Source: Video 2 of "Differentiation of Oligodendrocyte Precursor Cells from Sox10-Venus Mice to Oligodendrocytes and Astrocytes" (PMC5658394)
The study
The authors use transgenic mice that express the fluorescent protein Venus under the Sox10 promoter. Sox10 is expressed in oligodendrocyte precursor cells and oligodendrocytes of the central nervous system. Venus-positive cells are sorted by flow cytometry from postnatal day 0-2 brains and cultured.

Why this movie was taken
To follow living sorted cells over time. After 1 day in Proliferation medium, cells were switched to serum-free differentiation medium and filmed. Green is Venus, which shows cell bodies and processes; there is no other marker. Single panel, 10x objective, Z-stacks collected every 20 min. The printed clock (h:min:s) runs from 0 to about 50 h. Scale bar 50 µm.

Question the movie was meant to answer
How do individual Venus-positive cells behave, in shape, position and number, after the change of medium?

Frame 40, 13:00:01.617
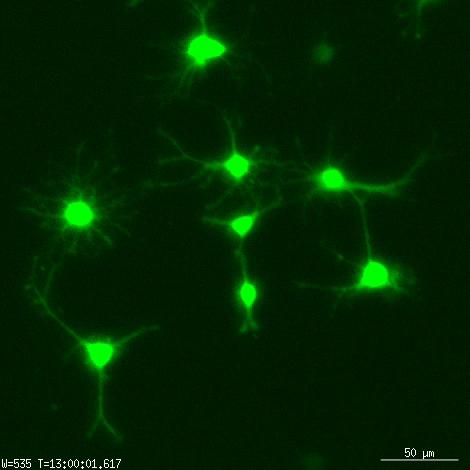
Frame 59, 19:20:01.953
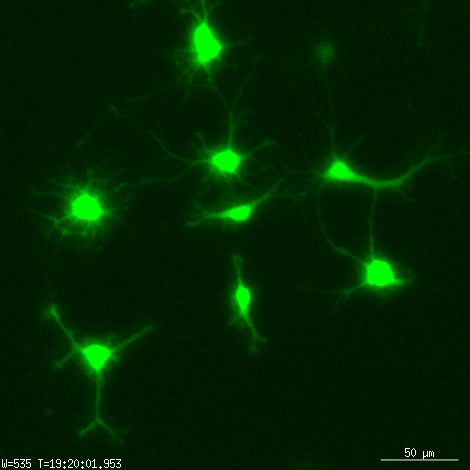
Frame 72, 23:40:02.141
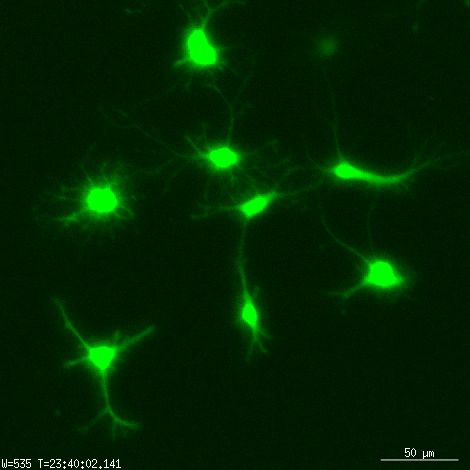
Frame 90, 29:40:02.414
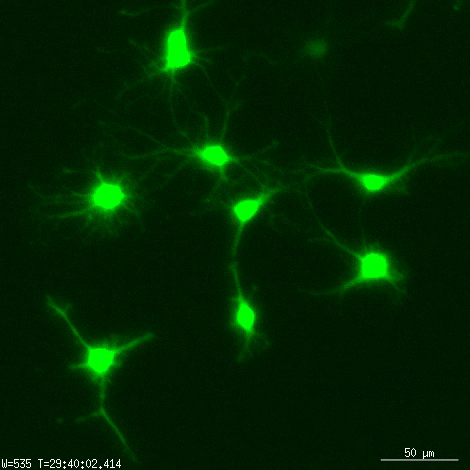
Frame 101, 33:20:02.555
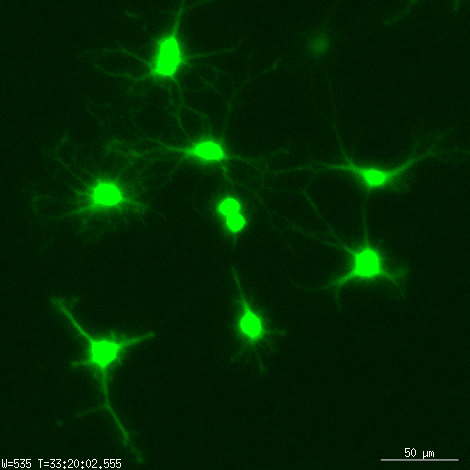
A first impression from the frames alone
All four divisions, in two lineages, separate along nearly the same axis, which is also each mother's earlier long-process axis. Seen: in each case the daughters emerge one above the other. The line between them lies within roughly 20 degrees of the same direction at first separation (my reading from the contact sheets). In each case it also follows a long process or kin strand the mother carried beforehand, even when the mother had become almost completely smooth (33:20) or round (42:00). Established knowledge: in other adherent cells, retraction fibres and the adhesion pattern can orient the spindle. Inference: the axis is probably remembered through residual attachments, and the founder's line would then be inherited by its daughters. The three founder-lineage events are not independent. A field-wide cue such as substrate texture or flow would give the same result, and n is four.

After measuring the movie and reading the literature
Dividing glial precursors loosely follow old processes
Four dividing oligodendrocyte precursors in one field, and a fifth in the paper's other movie, split within about 30 degrees of a process the mother had before, but five events and processes picked afterwards cannot show that cells remember their axis.

What cannot be shown comes first. The movie has no spindle, membrane or adhesion label, so memory and its cause are untested, and the two predictors that need no choosing came out against the idea. Across five divisions the brightest process misses the division axis by 32 degrees on average (p=0.14), and the nearest process is little closer than chance, 15.9 against 19.1 degrees (p=0.33). With the four original events alone they were weaker still (p=0.36 and 0.49).

What is seen is this. Four precursors divide in the main field, three from one lineage. Their daughters separate at 6, 12, -12 and -7 degrees from vertical. The shared axis is real in 4 of 4, but counted as two lineages it has a chance of 0.27. At the earliest elongated stage the spread is already 40 degrees.

A division at the edge of the paper's other movie, which I first missed, gives an outside check. It separates at 29 degrees, 1 degree from the mother's brightest process and about 5 from her body axis. It therefore fits the process idea and not a vertical rule, though its dish orientation is unknown and its upper half is cut by the frame. The founder also fits: its lower process, traced outward, lies 2-6 degrees from the later axis, though its root is 26 degrees off. The other three lie 13-27 degrees from the named process or strand. Taking the named processes, the fit looks strong (p=0.006), but they were picked after the event and three mothers are kin.

Remnants of processes survive rounding in 3 of 5 divisions, and in two of these the same track brightens again within 40 minutes. The body slid toward its process or strand in 2 of 4, and not in the other two. Comparing process maps before and after gave a match over a wide ring but not over narrow ones, and two metaphase images showed no match. Reuse of old tracks is thus seen, not proved.

The source paper shows one division, the upper daughter's, in Figure 5b and says only that division occurred; Supplementary Figure S2 shows most cells were cycling beforehand. Retraction-fibre guidance and footprint reuse are known in epithelial cells, edge retraction predicts the axis loosely, and a mechanism without fixed memory exists. What remains new is only the cell type, in five events. My verdict: an ordinary, loosely oriented mitosis, with the tight common axis owed largely to kinship and small numbers.

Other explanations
1. Axis memory held by residual attachments (finder's idea), 25%. For: D1 and D5 agree within about 6 deg and both keep visible remnants; D5 was not used to form the idea. Against: blind predictors fail; D3 shows no clear remnant; D4's remnants include an equally long arm 45 deg off.

2. Chance with post hoc choice of process, 15%. For: mothers have 3-5 arms, so some arm lies within about 19 deg of any axis by chance. Against: D5 fits its brightest arm and its body axis.

3. Field-wide substrate or flow cue, 5%. For: unrelated D4 shares the axis; the touching top pair also came apart obliquely upward at frame 111. Against: process orientation is nearly isotropic, order 0.08-0.12, slight bias nearer horizontal (weak because of halo). D5 is off vertical but in another field whose dish orientation is unknown.

4. Founder's line inherited through the sister strand, 4%. For: D2 and D3 are 6 and 18 deg from D1. Against: they miss the strand by 22-27 deg, and unrelated D4 has the same axis.

5. Imaging artefact, 1%: jitter is sideways, the wrong direction.

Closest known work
Nearest: PMC7614879 (opened): retraction fibres normally guide spindle positioning and hold a memory of interphase shape; daughters respread along them into the mother's footprint. Same idea, tested properly; MCF10A epithelial cells, not glia.
PMC7521479 (opened): cells divide along the interphase long axis despite rounding, without needing a fixed adhesive memory; a competing mechanism in HeLa cells.
PMC4910015 (opened): division axis correlates with edge retraction in rounding; a shape-distance prediction falls within 30 deg in 55% of cells. Comparable looseness to these five events.
PMC7619237 (passages opened): interphase shape sets the mode of mitosis in endothelial and neural crest cells; those keep their shape, whereas D1 and D3 round.
PMC1481529 (passages): time-lapse of oligodendrocyte progenitor clones; kinetics, no axis in what I read.
PMC6104045 (keywords): asymmetric OPC division; no process-axis result found.
PMC12193269 (abstract only): long prometaphase axis predicts spindle orientation better than interphase axis.
Left as new: only the cell type, five OPC divisions with angles and remnants. No OPC paper on this appeared in my searches, which cover titles and abstracts of open papers only.

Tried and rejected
Fifth division in the main movie's top pair: rejected; two cells touched (frames 27-31) and two came apart at frame 111. 'No division in the other movie': my own first statement, wrong; denser viewing found one at frames 102-105. Brightest and nearest process as predictors: no better than chance. Process-map rotation test: positive in a wide ring, not robust, not used as proof. Field texture: no vertical bias, weak test. Body shift toward the process as a general rule: only 2 of 4.

